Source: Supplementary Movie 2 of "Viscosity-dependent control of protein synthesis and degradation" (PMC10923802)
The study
The authors use cell-free cytoplasm from Xenopus laevis eggs, which can be diluted or concentrated, to test how the concentration of cytoplasmic macromolecules affects basic functions of the cytoplasm.

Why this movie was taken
It is part of the basic description of the altered extracts. A cycling extract was concentrated about two-fold on a 10 kDa cut-off spin filter; this 2x retentate was then diluted with the essentially protein-free filtrate. Rows run from 2.0x (top) to 0.2x (bottom), where 1.0x is the normal concentration. Left: grey images of SiR-tubulin, a microtubule stain (200 nM), all at equal exposure, in wells of a 96-well plate under mineral oil, by epifluorescence. Right: SiR-tubulin intensity against time, from the central 1/9 of each well, drawn as the movie runs; curve colour only marks the row. Traces appear rescaled, so heights should not be compared between rows. Imaging was one frame per 2 min; the axis is in minutes. No scale bar.

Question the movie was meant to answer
How do the microtubule signal's spatial pattern and its changes over time compare across cytoplasmic concentrations?

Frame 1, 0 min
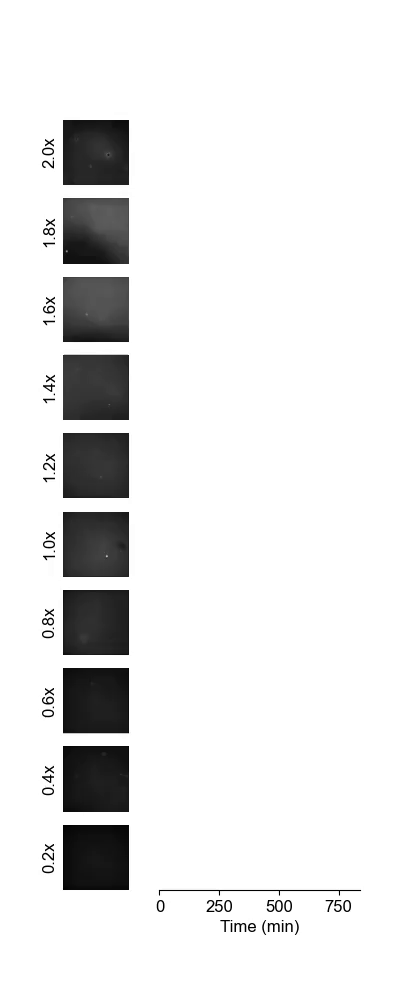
Each well holds undiluted or adjusted egg cytoplasm without cell boundaries: tubulin, microtubule-associated proteins, motors, organelles and the cell-cycle machinery. In cycling extracts generally, newly made cyclin B activates Cdk1, which drives mitosis and then triggers APC/C-mediated cyclin destruction, returning the cytoplasm to interphase. Microtubules follow this clock, growing long and abundant in interphase and becoming short and dynamic in mitosis. SiR-tubulin, a docetaxel-based probe, fluoresces more strongly on polymer, so its rise and fall can report these alternations, though it may itself slightly stabilise microtubules. Because the filtrate keeps small solutes, the series mainly varies macromolecules, changing reactant amounts and crowding together while many rate and balance relationships could be preserved. The experiment asks where oscillation and self-organisation fail.

At the start, the cytoplasm shows no resolved asters or organised microtubule arrays; the signal is mostly diffuse, and the isolated specks cannot be identified as nucleation centres. Signal is faintest in the most dilute extracts, as expected with less tubulin, but 2.0x is dimmer than 1.8x and 1.6x, so brightness does not simply track concentration. The broad shading at 1.8x and 1.6x may reflect uneven mixing or illumination. No traces exist yet, so cell-cycle phase cannot be assigned.

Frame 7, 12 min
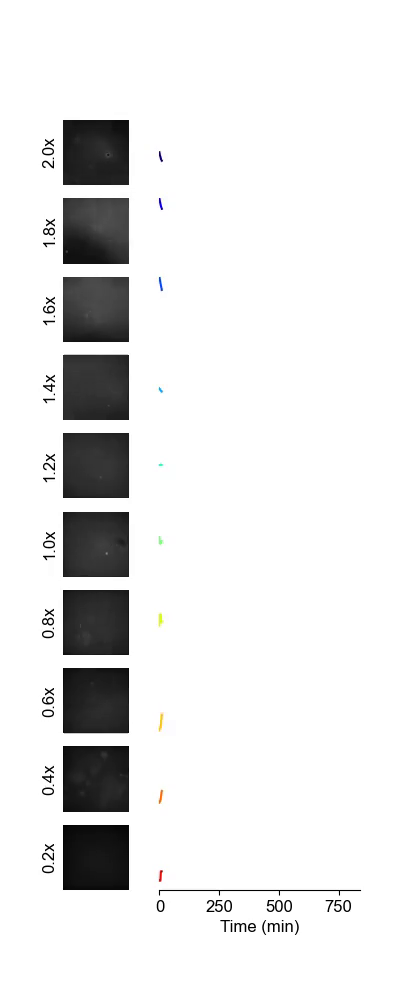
The dilute cytoplasm is probably beginning to assemble microtubules, while the concentrated cytoplasm shows no net gain. SiR-tubulin signal climbs at 0.6x, 0.4x and 0.2x, although the 0.2x rise soon levels off and its well stays nearly black. At 0.4x, several soft, rounded patches brighten out of the diffuse background. These may be young asters, in which microtubules grow from scattered nucleation sites and motors start to gather them, but no radial filaments are resolved.

From 1.4x to 2.0x the signal falls instead, 1.2x is flat, and 1.0x and 0.8x show only small, non-sustained changes. The fall could mean polymer loss, but the diffuse signal at 1.6x and 1.8x dims without any array coming apart, so warming, probe equilibration, settling or bleaching could also explain it. Chilled extracts generally polymerise tubulin as they warm. These opposite early slopes therefore probably reflect start-up, and no trace yet shows a full cell-cycle oscillation.

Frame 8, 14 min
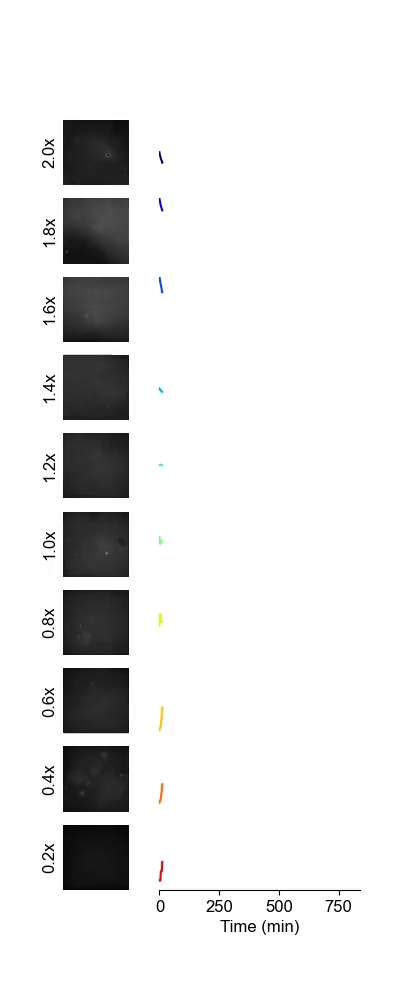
The three most dilute extracts are still gaining SiR-tubulin signal, consistent with microtubules still assembling or the probe still equilibrating with polymer. The traces at 0.6x and 0.4x keep climbing. The 0.2x trace steps up again, so the plateau I noted there was only a pause. Because that trace is rescaled and its well remains nearly black, the absolute gain is probably very small and is not evidence of organised microtubules. At 0.4x the soft patches persist in roughly the same places, which favours local microtubule assemblies over passing particles, but no radial arrays are resolved.

The concentrated extracts from 1.6x to 2.0x continue their slow decline without any structure disassembling. The 1.2x cytoplasm, flat until now, and the 1.4x cytoplasm lose about 7% of their signal within this single 2 min step, before the drawn traces show it. This may be the first sign of polymer loss, or only a small fluctuation. The single speck at 1.2x vanishes in the same step, so it was probably a drifting or defocusing particle rather than a stable nucleation centre. No trace has reversed into a cycle, so start-up drift remains a possible explanation.

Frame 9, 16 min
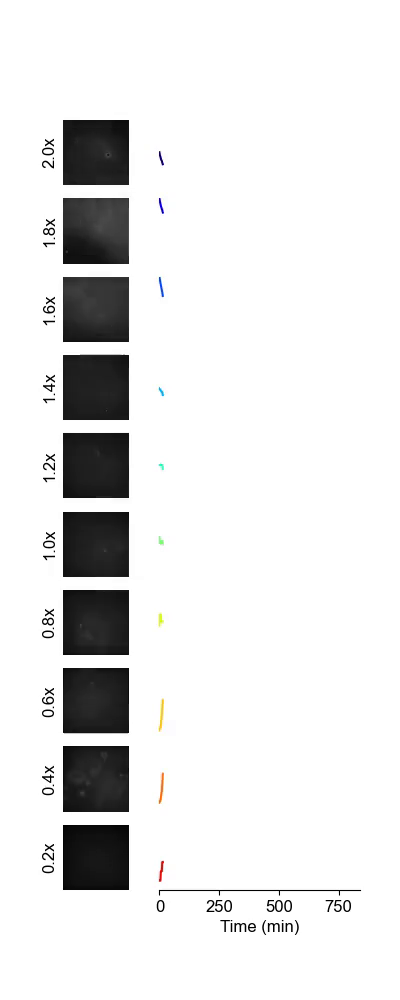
Microtubule polymer is probably collapsing through the middle of the series. Within one 2 min step the 1.0x, 1.2x and 1.4x cytoplasm loses about a third of its SiR-tubulin signal, 0.8x about a quarter and 1.6x nearly a fifth, while 1.8x loses less than a tenth and 2.0x barely changes. The drawn traces run slightly behind the wells and show little of this yet. Bleaching or warming would hardly act so fast and so unevenly. Entry into a first mitosis, when Cdk1 activity makes microtubules short-lived, fits better, although Cdk1 is not measured and a start-up disturbance is not excluded.

The dilute extracts lag behind. At 0.6x the signal has just turned down after its rise, while 0.4x still gains polymer. Its patches hold their places and stand out more, and one now has a dim centre inside a brighter rim, which strengthens the case for young asters, though no radial filaments are resolved. The 0.2x well stays nearly black and shows no comparable fall. The faint smudge at 1.2x lies away from the vanished speck, so it is not that speck returning.

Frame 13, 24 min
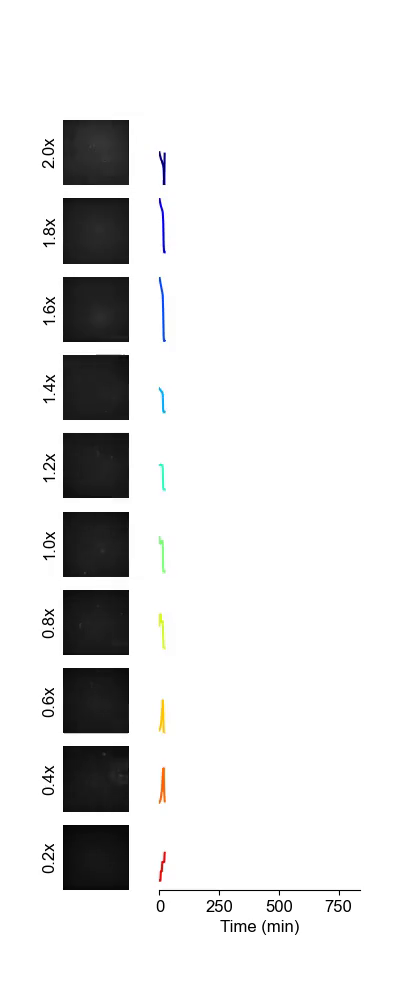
Microtubules have now depolymerised across most of the series, as expected if Cdk1 is driving the extracts into their first mitosis. The loss is half complete near 15 min from 0.8x to 1.4x, by 16–17 min at 1.6x, 0.6x and 1.8x, and last at 0.4x, near 19 min, where the patches fade and one ring-shaped aster at the margin outlasts them. This stagger argues against a lamp change or bleaching and fits a clock fastest near or slightly above normal concentration, though most of it spans barely one imaging interval and no Cdk1 or DNA marker confirms mitosis.

At 1.8x the bright zone shrinks to a central remnant before vanishing. A mitotic front could do this, but the corner that had been dark brightens at the same time until the well is uniform, so mixing or flow probably contributed there.

The 2.0x extract dips and rebounds sharply as brightness spreads from one edge. Regrowth on return to interphase is possible, but so is flow of uneven cytoplasm, because new specks arrive with the bright material. The 0.2x extract never drops and steps up again, showing no sign of cycling.

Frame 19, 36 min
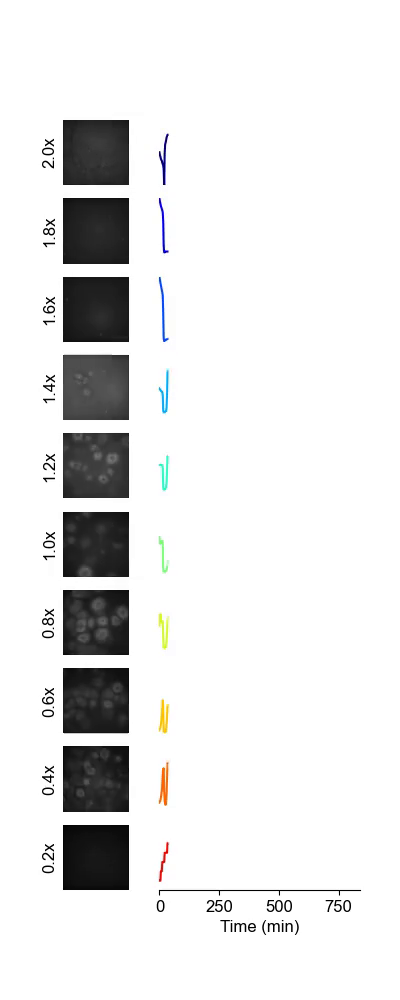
Extracts from 0.4x to 1.4x regrow microtubules, supporting the 24 min reading of mitosis followed by return to interphase, though Cdk1 is still unmeasured. Scattered foci appear at about 26–28 min and widen steadily into discs, many with dim centres and brighter rims. These are probably interphase asters whose growing fronts carry most polymer outward; in egg extracts generally, nucleation continues away from the aster centre (PMC5207775).

The 0.4x extract fell last but regrows with the others, so its low-polymer phase was shorter. At 1.0x regrowth lags across the whole well, not just in its measured centre: its asters are fewer and most stay dim, and only one near the margin is bright. At 1.4x few foci form, then signal rises across the whole well by 34–36 min and swamps them, suggesting widespread assembly between asters.

Cytoplasm at 1.6x and 1.8x stays low, whether delayed, arrested or never cycling. The 2.0x signal climbs and then flattens without asters, having rebounded before the others, which makes mitotic exit less likely there. The 0.2x trace steps up, but no structure appears.

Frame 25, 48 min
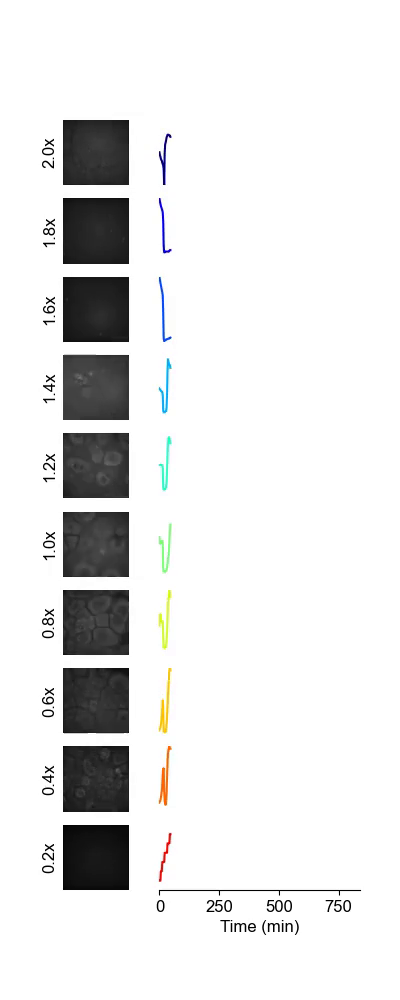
Expanding asters are meeting their neighbours and dividing the cytoplasm into cell-like territories. At 0.8x the discs widen and press together from about 38 min, and dark seams separate polygonal compartments by 42–48 min as the bright rims soften. Fainter seams cross 0.6x, and a few appear at 1.0x. In egg extracts generally, antiparallel overlap between asters recruits crosslinking and cytokinesis proteins, and PRC1 with Kif4A is thought to limit further growth, while dynein helps pull contents inward. Either could clear the seams here, but neither is labelled. The dimming rims suggest the growing fronts have stopped at contact as polymer spreads more evenly.

Net assembly is ending in most cycling extracts: 0.4x to 0.8x level off, while 1.2x and especially 1.4x turn down. The broad glow at 1.4x fades while its foci persist, perhaps approaching another mitosis, though no abrupt collapse has occurred. At 1.0x signal still climbs as its sparse, slower asters finally fill the well, consistent with the late start noted at 36 min.

The 1.6x and 1.8x extracts barely rise and form no asters, 2.0x plateaus, and 0.2x still only steps upward.

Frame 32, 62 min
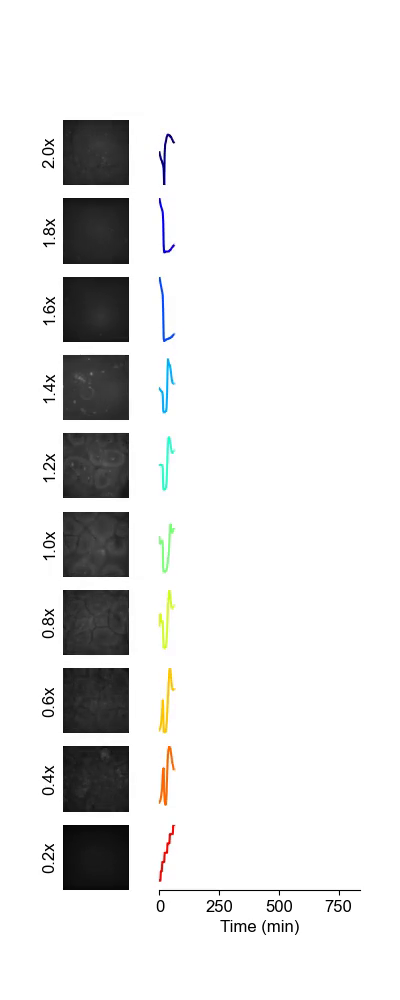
The cycling extracts remain in what looks like interphase while losing some microtubule polymer, without a second mitotic collapse. SiR-tubulin falls partway from 0.6x to 1.4x, then levels off or turns slightly up by 60–62 min; 1.0x peaks last, as its later rise predicted. Compartments survive this loss: dark seams now enclose large polygons at 1.0x and persist more faintly at 0.8x. That weakens my 48 min suggestion that 1.4x was approaching mitosis. Assembly may have overshot before settling, or polymer may have redistributed as asters matured.

At 1.2x the asters keep widening, with dim interiors and bright rims pressing together, and small puncta appear, some inside the asters. At 1.4x similar puncta and a faint ring emerge as the diffuse glow fades. These may be microtubule-organising centres or material gathered by motors, but neither is labelled.

The 0.4x extract is still losing signal as its asters fade. Signal at 2.0x slowly declines, while 1.6x and 1.8x creep upward without asters, and 0.2x only steps up.

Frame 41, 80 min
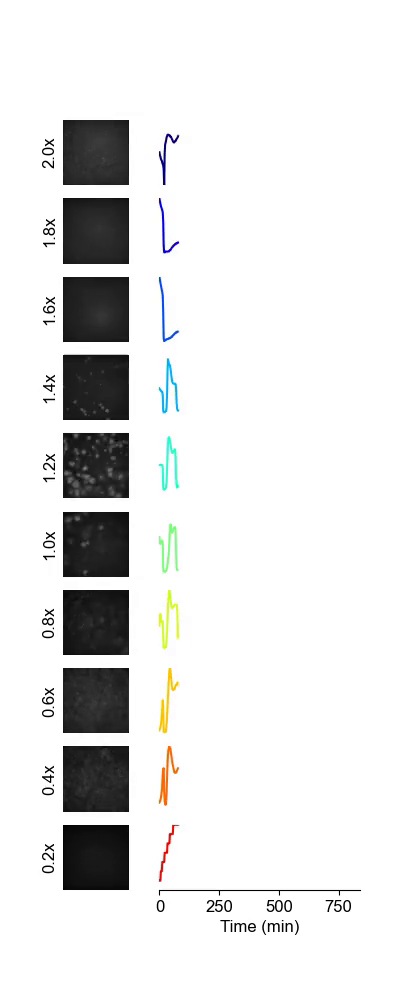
The extracts from 0.8x to 1.4x lose their microtubule arrays abruptly a second time, strong support for a repeating cell cycle, with mitosis the likely cause, though Cdk1 is unmeasured. At 1.2x the polymer is already clearing from the margins at 68 min; 1.2x and 1.0x collapse by 72 min, and 1.4x by 76 min. At 0.8x a dark front advances from one side from 68 min, leaving a shrinking remnant at 76 min that is gone by 80 min. Such travelling loss fits a mitotic wave, in which Cdk1 activation spreads through coupled cytoplasm. The spacing between collapses is roughly 50 min at 1.2x.

Recovery starts at once: by 80 min compact foci crowd 1.2x, with fewer at 1.0x and 1.4x. They outnumber the first-cycle asters, perhaps because organising centres duplicated or split, although new nucleation is possible.

The 0.6x and 0.4x extracts instead regain some signal, consistent with a longer interphase. The 2.0x signal turns upward, and 1.6x and 1.8x creep up, all without asters; 0.2x plateaus.

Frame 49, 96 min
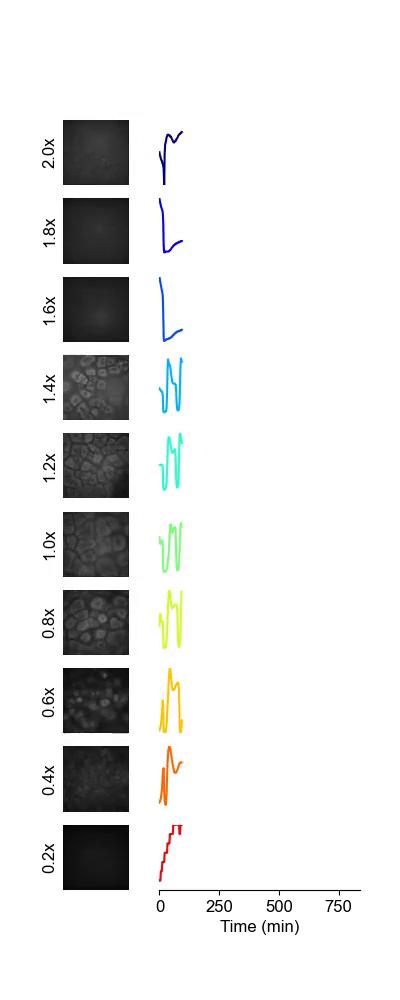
Most cycling extracts rebuild their compartments in a second interphase, and faster than in the first. At 1.2x the crowded asters meet within about 6 min, and dark seams outline small polygons by 86 min. At 1.0x sparser asters take until about 94 min and form larger territories, so the spacing of organising centres probably sets both compartment size and time to contact. At 1.4x the asters become rings while diffuse signal rises between them, again suggesting assembly outside asters. Signal at 1.2x has just peaked and one corner dims, but there is no collapse yet.

The 0.6x extract now loses its polymer at about 86 min and grows new foci from 90 min. Its collapses are just over 60 min apart, confirming the longer cycle suspected at 80 min. At 0.8x foci appear by 86 min and are meeting by 96 min.

The 0.4x signal levels off without a second collapse, so its interphase is longer still or its clock is failing. Cytoplasm from 1.6x to 2.0x creeps upward without asters. The 0.2x trace flips by single steps, probably camera or display grey levels rather than polymer changes.

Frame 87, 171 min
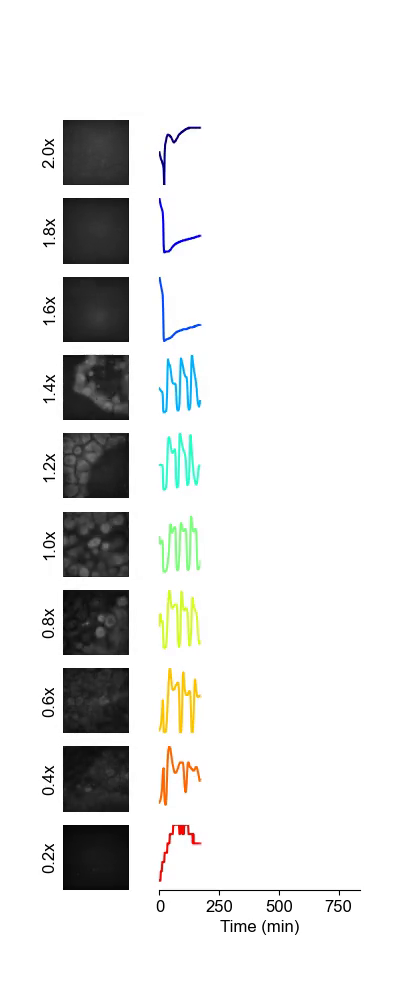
Cytoplasm from 0.8x to 1.4x completes two more losses and regrowths of microtubules, strengthening the case for a self-sustained cell-cycle clock. At 1.0x the troughs fall near 120 and 160 min, and fresh asters crowd the well by 171 min. At 0.6x polymer is lost again near 131 min, so its cycle shortened to about 48 min. The 0.4x extract has a true collapse after all: polymer clears inward from one side at 100–109 min and compact foci regrow behind it, then the sequence repeats from about 161 min. Its clock was slow, near 60 min, rather than failing.

At 1.2x the corner that dimmed by 96 min never relights, and the void grows at successive cycles to about 40% of the well while asters beside it keep cycling. At 1.4x a similar void spreads from the opposite corner: polymer clears toward one remnant at 157–163 min, then regrows as a band around a still-dark interior, leaving the outer half empty. Such loss differs from mitosis because no regrowth follows. Contraction or local arrest could cause it. So could apoptosis, which in other extracts spreads as a wave and destroys the microtubule signal (PMC11237086); no caspase is measured here.

The 1.6x to 2.0x extracts still form no asters, and neither does 0.2x.

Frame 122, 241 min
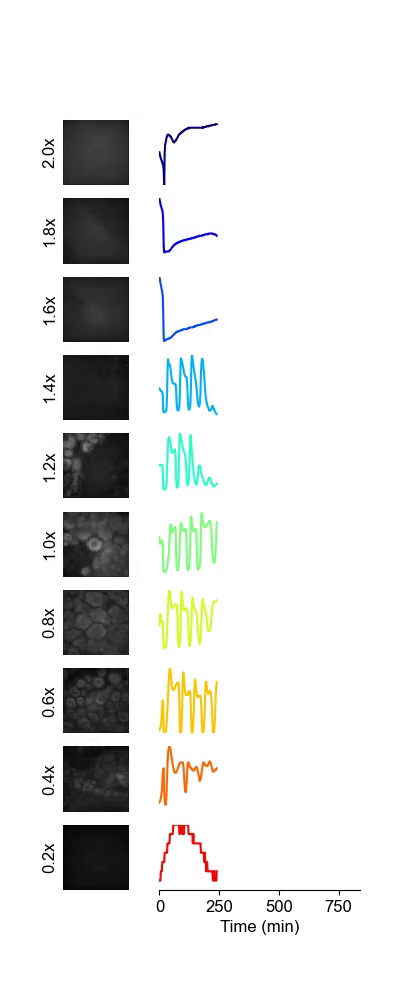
Cytoplasm at 1.4x is losing its ability to rebuild microtubule arrays. Its active territory shrinks from about 60% of the well at 179 min to one cluster near 193–197 min, regrows only to about 20% at 221 min, and is gone by 235–241 min. At 1.2x the void also keeps growing, yet asters along the remaining margin still turn over about every 36 min. The falling central trace there therefore reflects shrinking territory, not a stopped clock. A spreading apoptotic front, local arrest, energy depletion or contraction could each explain this.

At 1.8x a sharp-edged dark region enters from one corner at about 200 min and covers nearly a quarter of the well by 237 min, with a brighter edge ahead of it. No asters are visible there, so this is a slow one-way loss of diffuse signal, and it is why the trace has begun to turn down.

At 1.0x interphase lengthens: central troughs near 160 and 230 min are about 70 min apart. Polymer loss crosses the well from one side from about 205 min, and asters regrow behind it while older compartments persist ahead, strong support for travelling mitotic entry and exit. The 0.6x extract still collapses about every 45 min. Shallower dips at 0.8x probably average regions out of phase; 0.4x oscillates weakly.

The 1.6x and 2.0x signals creep upward, and 0.2x steps back to baseline.

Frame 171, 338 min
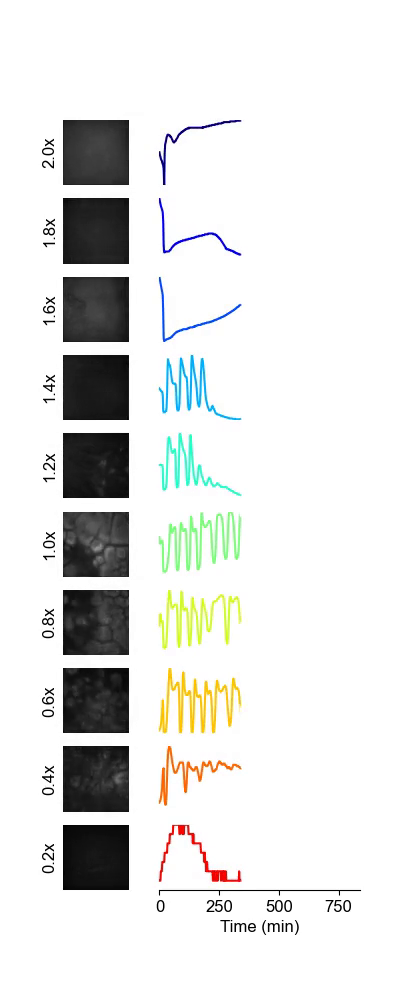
Self-sustained cycling now persists mainly at 1.0x and below. At 1.0x polymer loss starts at one side near 297–303 min and sweeps across as a dark band, reaching the far side by about 326 min. Asters regrow behind it from about 308 min while intact compartments ahead wait their turn. Its central troughs are again about 50 min apart, so the 70 min interphase I noted at 241 min was not a steady slowing.

At 0.8x polymer loss enters from one side at 265 min, the centre is empty near 281 min, and compartments are rebuilt by about 303 min. The next loss, from about 324 min, enters from the opposite side, with new foci there by 338 min, so the region that leads the cycle has moved. This cycle lasts about an hour at 0.8x, and one at 0.6x stretched to nearly 70 min. The 0.4x extract only ripples.

At 1.2x the marginal asters shrink to one cluster at 297–308 min, then vanish, leaving dim patches that do not cycle. At 1.4x a last scrap regrows at the margin around 245–257 min, then nothing. The dark front at 1.8x crosses most of the well by about 287 min and nothing regrows behind it, so its trace fell with a one-way sweep, unlike a mitotic band. Near 330 min similar dark edges enter 2.0x and 1.6x, although their central signals still rise.

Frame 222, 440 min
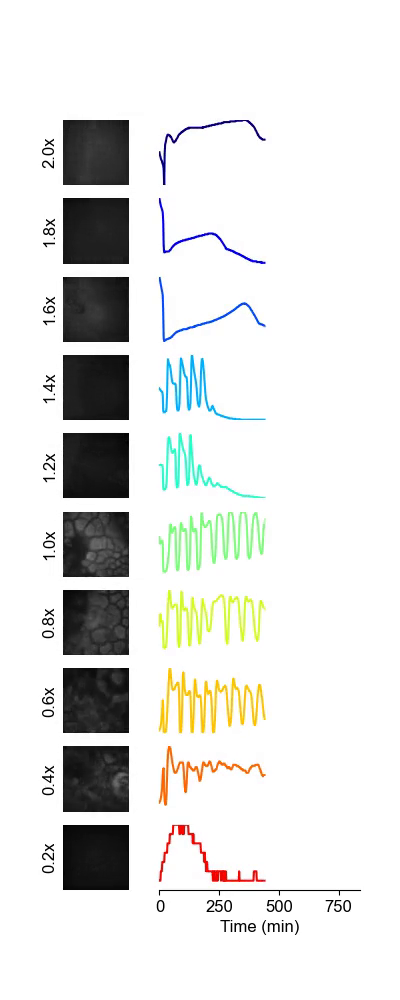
Cytoplasm at normal concentration still sustains its cycle through spatially relayed waves. At 1.0x polymer loss starts at one side by about 404 min and travels across in roughly 30 min. Small clustered asters regrow behind it from 406–410 min, while a large fan-shaped array ahead survives until the front arrives. A similar pattern recurs about every 50 min, suggesting a persistent early-cycling region near that side, either a local pacemaker or a stable phase gradient.

At 0.8x loss and regrowth cross in the opposite direction. Central troughs near 342 and 402 min give a cycle of an hour. The 0.6x cycle has recovered to about 50 min after its one long interphase. Its troughs are shallower and its arrays patchy, probably because neighbouring regions are out of phase. The 0.4x extract keeps a bright arc but only ripples.

The last dim patches at 1.2x have disappeared, and 1.4x stays empty. The signal peaks at 1.6x and 2.0x near 360 min are ended by slow dark fronts. One crosses 1.6x from one side and covers about three quarters of the well by 436 min; two close in on each other at 2.0x and meet by about 430 min. Each passes once and nothing regrows behind it, as at 1.8x. That argues against mitosis. Apoptosis, which travels at about half the speed of mitotic waves in other extracts (PMC11237086), or a retreating contracted gel could do this; neither is labelled.

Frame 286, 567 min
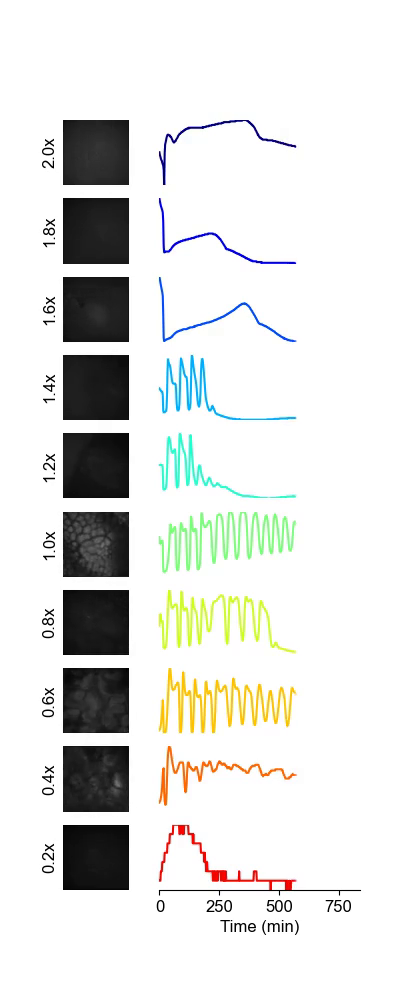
The 0.8x extract has stopped rebuilding microtubules. After its last full interphase a loss front enters from about 440 min and crosses the centre by 470 min. Instead of refilling the well, asters regrow only in a strip along the far margin at 480–492 min. That strip then narrows from its inner side and is gone by about 525 min, leaving a faint fixed streak. This repeats the shrinking territory seen at 1.4x and 1.2x, and again a margin keeps cycling until it is overrun. The void advances across the well over roughly 80 min, far slower than the earlier mitotic fronts here, so a spreading apoptotic state is a good candidate; lasting arrest, energy depletion or contraction remain possible. Because 1.0x outlasts it, failure is not simply ordered by concentration.

Cytoplasm at 1.0x keeps relaying loss and regrowth as a diagonal band crossing in roughly 30 min. Its cycle has shortened from about 50 to 40 min, and its compartments are smaller and more numerous, so asters probably arise closer together and have less time to grow. Its shallower troughs fit a measured area holding several phases at once.

The 0.6x extract still regrows patchy arrays about every 40–55 min, and 0.4x ripples. Signals from 1.6x to 2.0x decline or flatten without asters.

